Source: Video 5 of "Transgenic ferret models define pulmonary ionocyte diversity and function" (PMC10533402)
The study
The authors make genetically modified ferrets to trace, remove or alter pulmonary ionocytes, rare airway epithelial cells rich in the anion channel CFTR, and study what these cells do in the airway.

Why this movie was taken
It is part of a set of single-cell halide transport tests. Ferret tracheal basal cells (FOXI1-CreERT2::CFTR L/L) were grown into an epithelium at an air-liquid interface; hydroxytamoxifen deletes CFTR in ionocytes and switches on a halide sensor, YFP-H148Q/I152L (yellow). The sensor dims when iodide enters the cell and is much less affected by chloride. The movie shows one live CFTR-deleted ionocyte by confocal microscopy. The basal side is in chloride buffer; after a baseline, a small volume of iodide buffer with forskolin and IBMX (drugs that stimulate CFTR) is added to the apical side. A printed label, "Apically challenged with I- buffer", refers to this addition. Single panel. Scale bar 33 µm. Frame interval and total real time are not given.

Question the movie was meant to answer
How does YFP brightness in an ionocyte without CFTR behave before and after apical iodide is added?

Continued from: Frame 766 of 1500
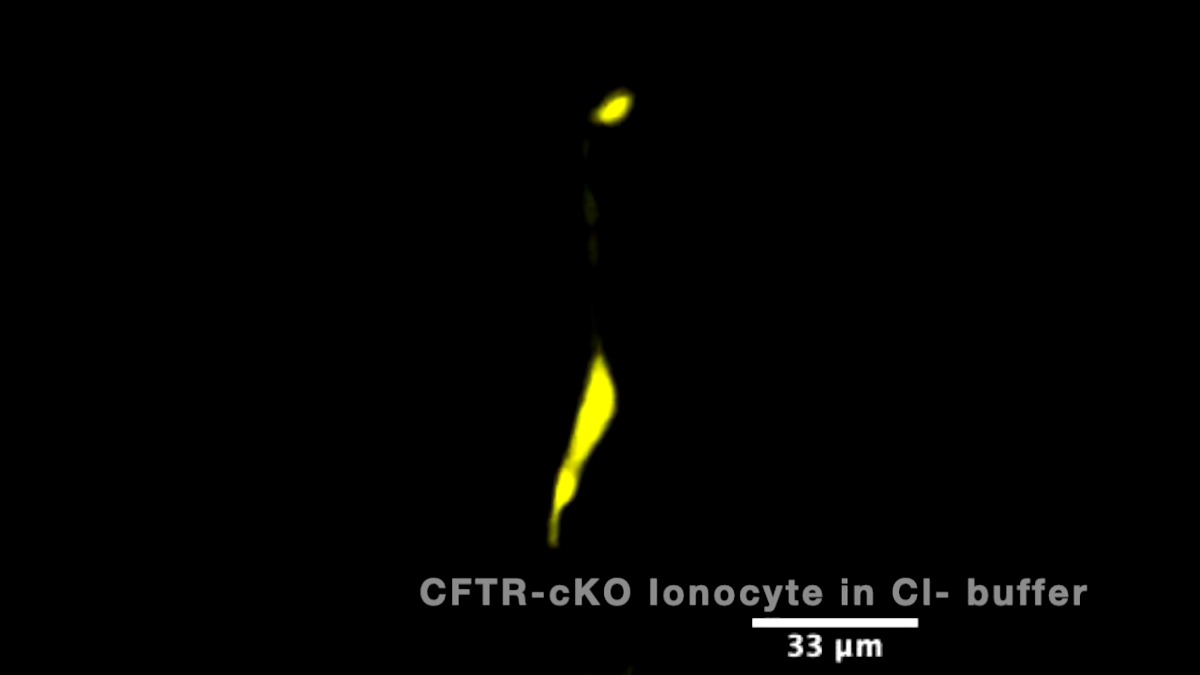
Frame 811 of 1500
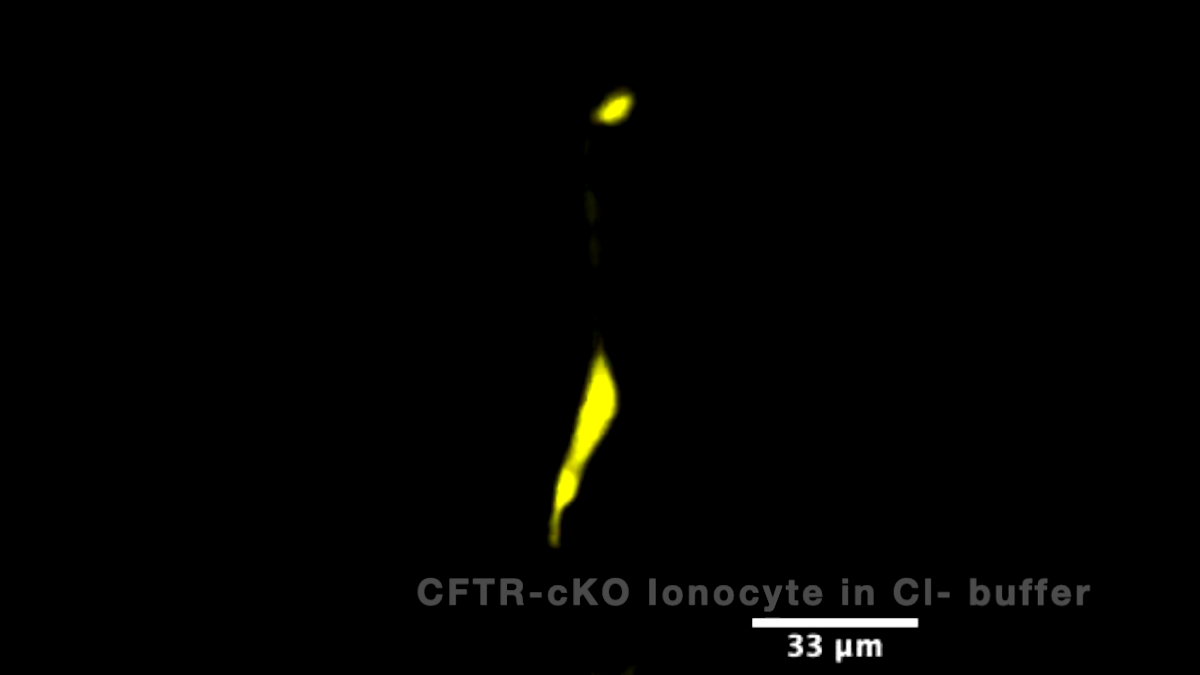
The CFTR-deleted ionocyte keeps most of its sensor signal, with no rapid quenching, and its fading stays confined to one end. The thin, beaded process loses about a third of its remaining signal and the distant swelling about 3%, while the tapered neck is steady within flicker. The short process and waist also hold, and the narrow half of the body is about 3% brighter. The cell barely moves.

The fade is therefore not evenly shared, and a slow cytosol-wide cause such as bleaching, acidification, a chloride rise or an iodide leak is still not needed. Continued slow settling explains it more simply. It does not look like a cAMP-opened anion pathway flooding the cell with iodide, which should dim the short process too. The chloride label is still fading and no challenge label has appeared, but if the earlier jolt was the addition, this is already part of the response.

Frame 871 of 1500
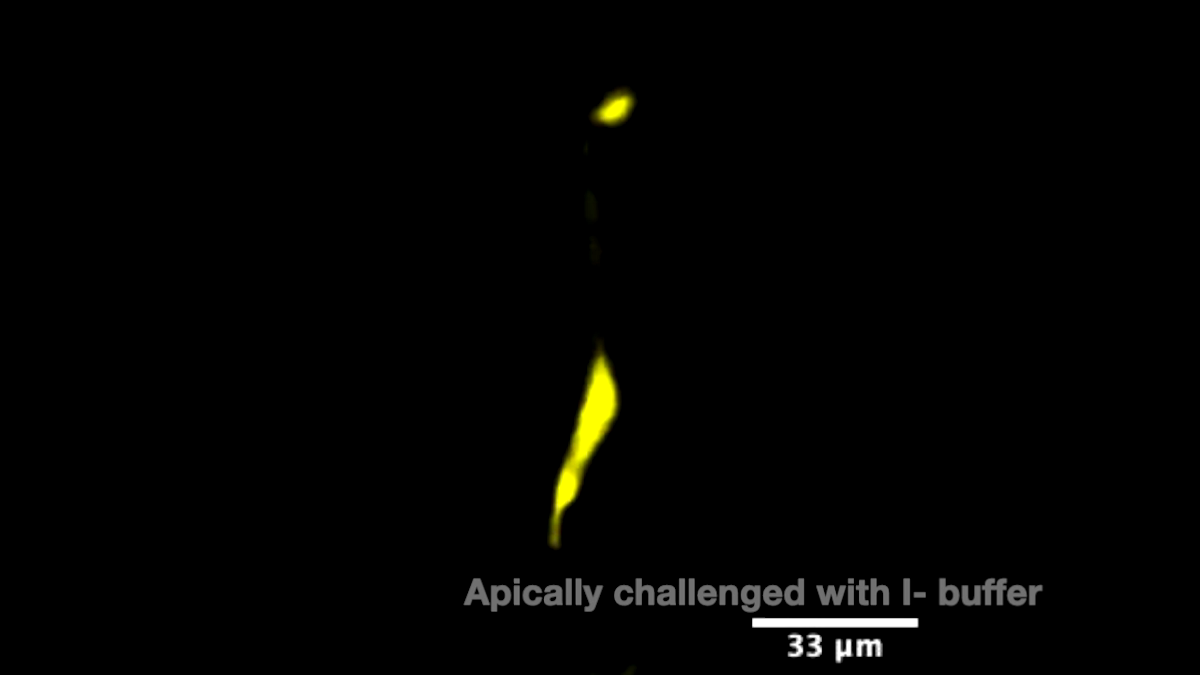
The CFTR-deleted ionocyte is now labelled as facing apical iodide with forskolin and IBMX, yet it shows no sharp quenching. Its body stays near saturation, and the short process and waist hold their brightness within flicker. The thin, beaded process loses about a quarter of what remained, the tapered neck about 6% and the distant swelling about 3%, without steepening as the label appears. If iodide has reached the apical membrane, the drugs should be raising cAMP, but this cell should lack the CFTR that cAMP would open. Little entry is therefore consistent with low apical iodide permeability.

The label fades in gradually and probably does not mark the moment of addition. In the companion movies of wild-type ionocytes it appears after a jolt, and with iodide the quenching also begins before it. The jolt in this cell was thus probably the addition, so the slow fading since then belongs to the exposed period. A small leak, bleaching and settling all remain possible causes of it, and saturation could hide modest quenching in the body.

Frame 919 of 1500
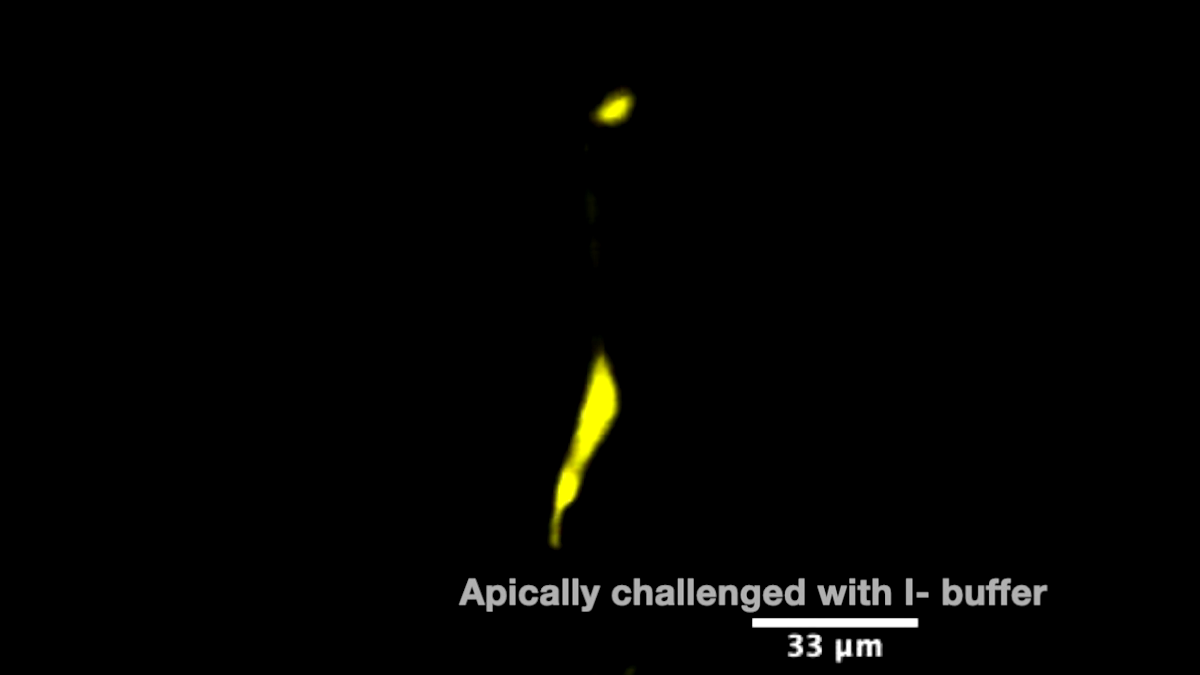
The CFTR-deleted ionocyte still lets in too little iodide to quench its sensor quickly, as the challenge label becomes clearer. The body stays largely saturated, the waist is steady, and the short process holds or brightens slightly. The thin, beaded process, the tapered neck and the distant swelling lose a little more signal, at about the earlier pace and with no new onset.

If forskolin and IBMX have raised cAMP by now, this steadiness suggests that cAMP is not opening another large apical route for iodide in this cell. Because the loss stays at one end while the other does not dim, settling explains it better than bleaching or a cell-wide leak. The body also shows no visible shrinkage of the kind a large stimulated loss of salt and water might cause. In the companion movie, a wild-type ionocyte facing iodide has lost over a third of its displayed signal within about 90 frames of its jolt. Saturation still hides modest quenching in this body, and without a time scale the entry rate cannot be given.

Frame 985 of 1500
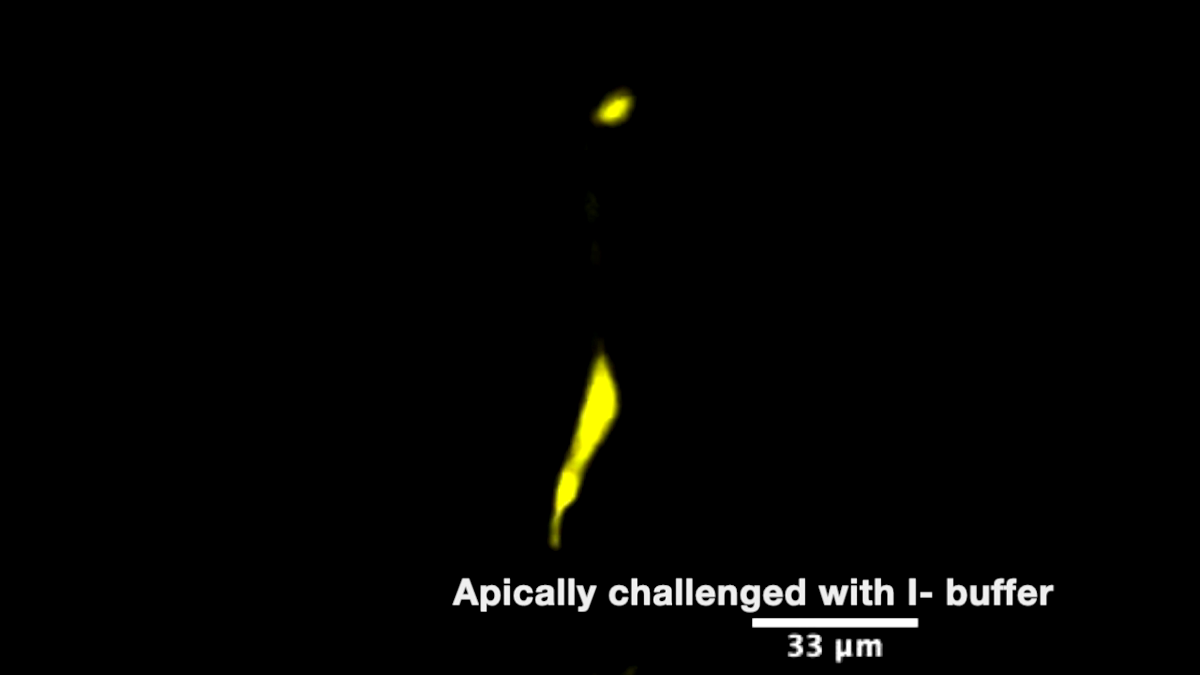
The CFTR-deleted ionocyte still shows no rapid quenching, even with the challenge label now almost fully bright. The wide part of the body and the core of the distant swelling stay saturated, the waist holds, and the short process is about 4% brighter. The thin, beaded process and the tapered neck are slightly fainter, continuing the earlier slow change without a step.

The lack of acceleration is informative because an open iodide path should add to cytosolic iodide with time. Any entry here must be slow, or nearly matched by iodide leaving, perhaps across the basolateral membrane into the chloride buffer; ionocytes in other airway cultures have basolateral barttin-dependent chloride channels (PMC10575720). This fits the loss of the main cAMP-gated apical anion channel, but a flat response has other possible causes: iodide may reach this membrane late or diluted, or the negative cell interior may oppose entry. Nothing yet shows that this particular cell's sensor can be quenched.

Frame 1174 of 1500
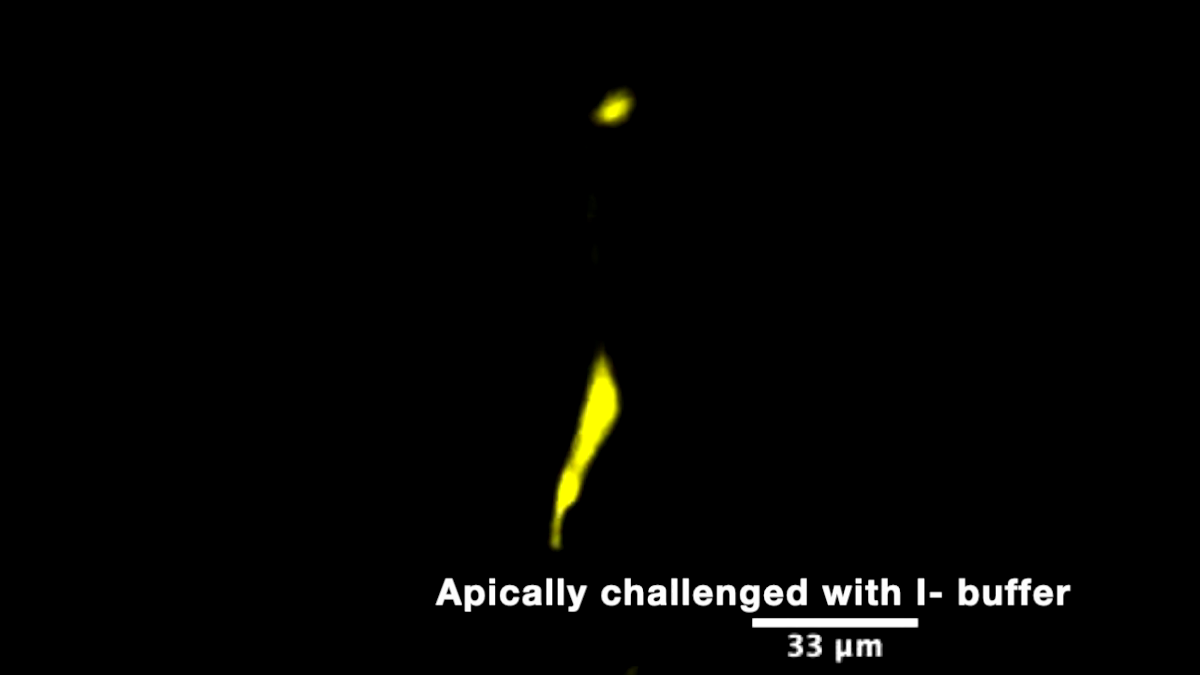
The CFTR-deleted ionocyte still admits too little iodide for rapid quenching, even over this longer stretch with the challenge label at full brightness. The wide part of the body stays saturated, the waist brightens by several percent, and the short process brightens by about 18%, to about a third above its level before the jolt. At the other end the thin, beaded process is now almost invisible, and the tapered neck and distant swelling are dimmer, all gradually and without a step.

Because iodide and bleaching can only dim the sensor, gain at one end with loss at the other favours the cell tilting or settling through the optical section. A slow leak beneath that shift is still possible. Other iodide-permeable routes may exist: calcium-activated chloride channels known from airway epithelia, for example, can carry iodide, but forskolin and IBMX act mainly through cAMP and would not be expected to open them strongly. The persistent signal therefore fits a cell lacking its cAMP-gated route, rather than one whose membrane is wholly impermeable to anions.

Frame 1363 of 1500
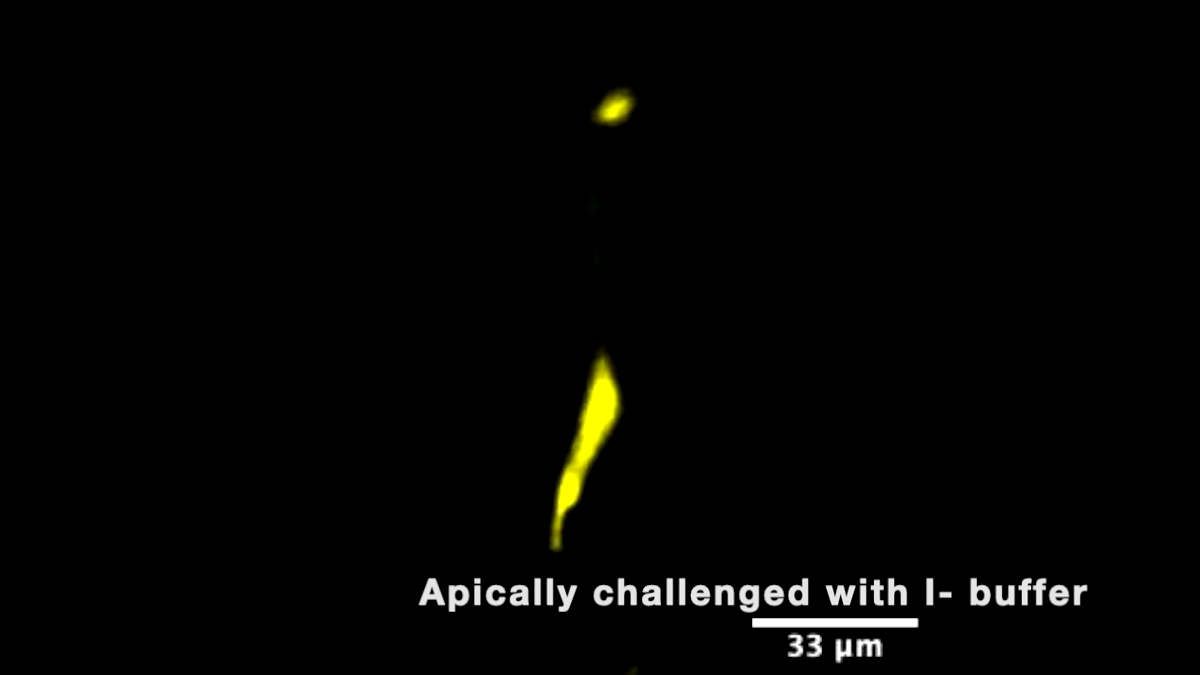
The CFTR-deleted ionocyte approaches a steady state under the iodide challenge: its sensor signal changes little over this long stretch. The short process and waist vary within a few percent, and the narrow half of the body still gains about 3%. The distant swelling loses about 3%, and the tapered neck dims by about 9%, more slowly than before. The thin process is already too faint to be informative.

The earlier opposite changes at the two ends have therefore largely levelled off. Settling through the optical section would slow like this as the epithelium came to rest, whereas bleaching under constant illumination should continue and should not brighten one end. A small iodide leak could also plateau, if entry through non-CFTR routes came to match exit, probably across the basolateral membrane. Either way, cytosolic iodide is not visibly climbing, as expected if cAMP has no CFTR to open. The retained sensor also suggests that the cell remains intact, although its ability to be quenched is still untested.

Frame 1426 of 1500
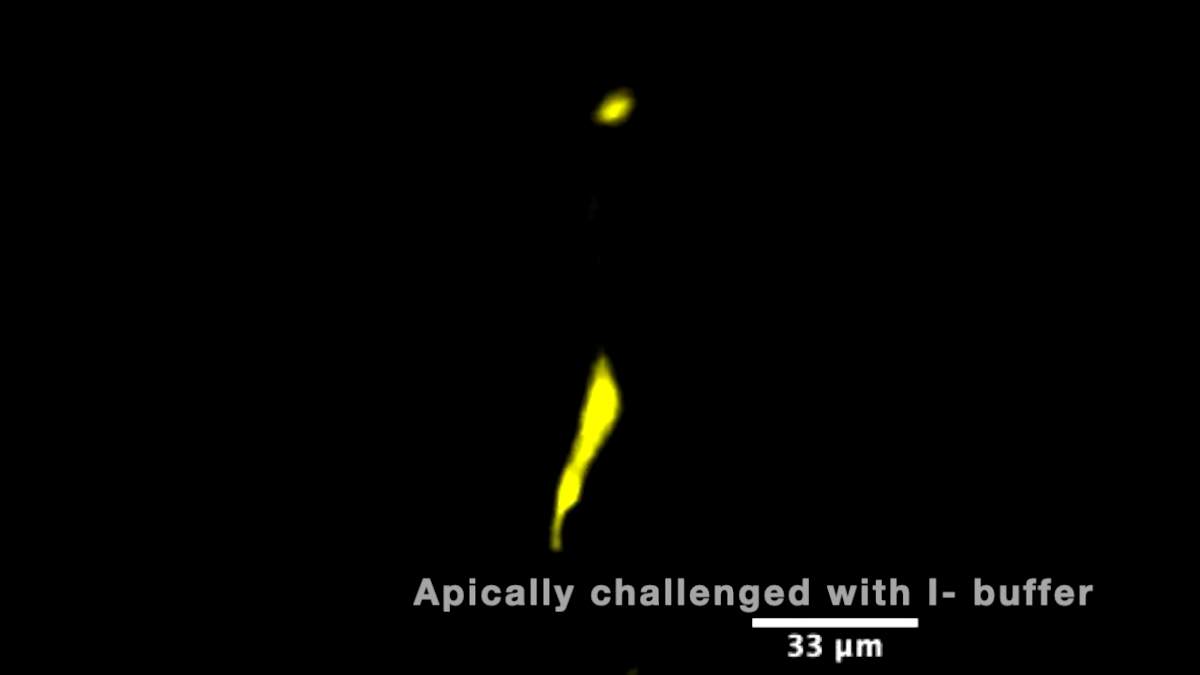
The CFTR-deleted ionocyte holds its plateau: the sensor signal in the short process, waist, tapered neck and swelling margin varies only within flicker, and the cell keeps its shape. The challenge label is fading out, but nothing indicates that iodide has been washed away, so this probably still shows the cell under challenge.

Late quenching would be expected if iodide had merely been slow to reach an open apical path, so the continued plateau makes a short delivery delay a weaker explanation. It also bears on the deletion itself. Removing the gene does not remove CFTR protein already made, which must turn over; any leftover channels that cAMP could open should admit iodide. The absence of visible quenching suggests that few functional channels remain, although saturation in the body and the lack of a CFTR-positive cell here keep this from being a measurement.

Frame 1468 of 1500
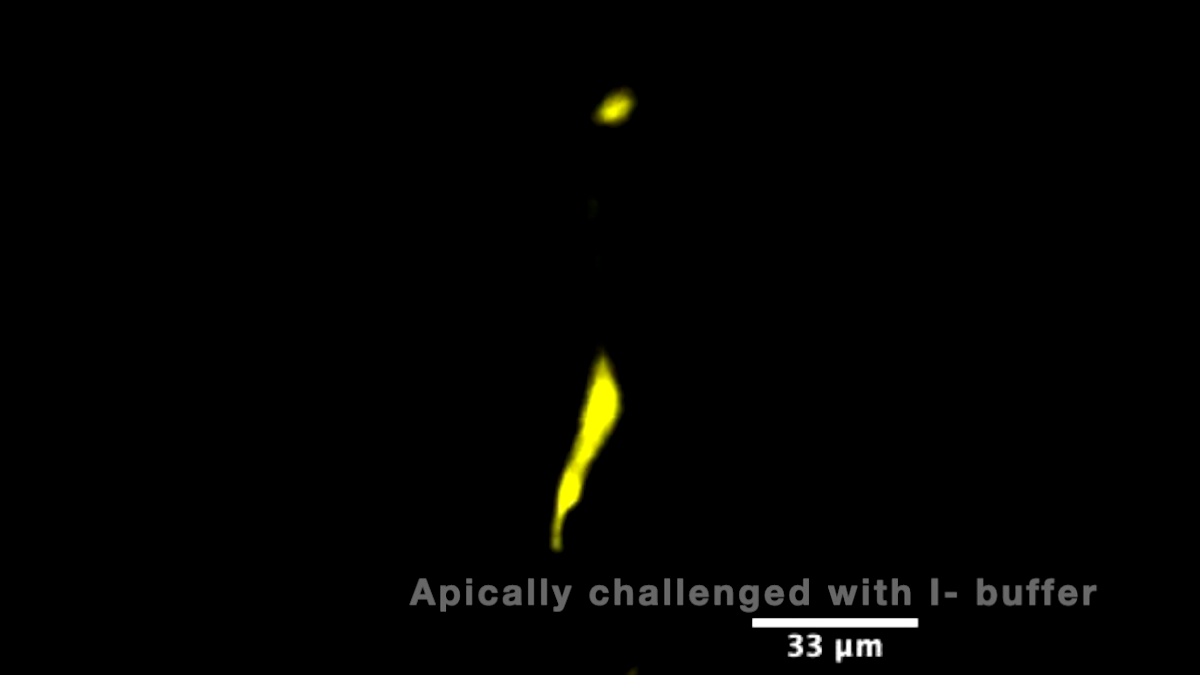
The CFTR-deleted ionocyte stays at its plateau to near the end of the movie. Its sensor signal in the short process, waist, tapered neck and swelling shows no change beyond flicker, and its outline is unchanged.

Across the whole movie, the cell keeps nearly all of its displayed YFP signal after apical iodide. What changes is the distribution: after the jolt that preceded the challenge label, the thin process, neck and swelling dim while the short process and narrow half of the body brighten, and both trends then level off. In the companion movie, a wild-type ionocyte falls to about a quarter of its starting signal and every part dims. Retained signal is what a cell would show if CFTR were its main cAMP-stimulated apical route for halide, leaving only slow entry by other paths.

My last note inferred too firmly that few functional channels remain: weak iodide entry also depends on the driving force across the apical membrane, which a change in membrane voltage could reduce even if some channels were open. One cell of each kind, with saturated bodies, supports the role of CFTR but does not measure it.

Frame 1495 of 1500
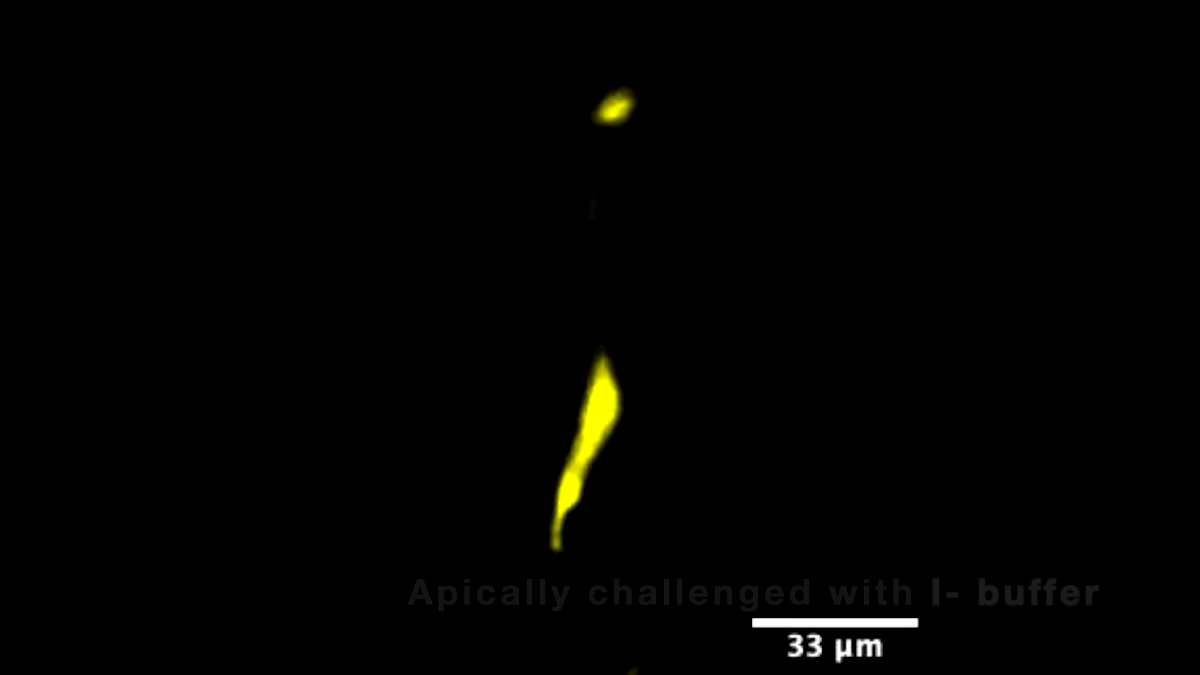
The CFTR-deleted ionocyte ends the movie on its plateau, with no late quenching: the sensor signal in the short process, the waist of the body and the distant swelling stays within flicker, and the cell keeps its shape. Only the challenge label fades, which does not show that iodide has been removed.

The unchanged signal means that cytosolic iodide is not visibly building up, either because little enters or because entry and exit balance. This is the outcome expected if the cell has lost its main cAMP-stimulated apical halide route. It remains a qualitative result from one cell, since the saturated body could hide modest quenching, and nothing here shows that the sensor would have dimmed had iodide entered freely.

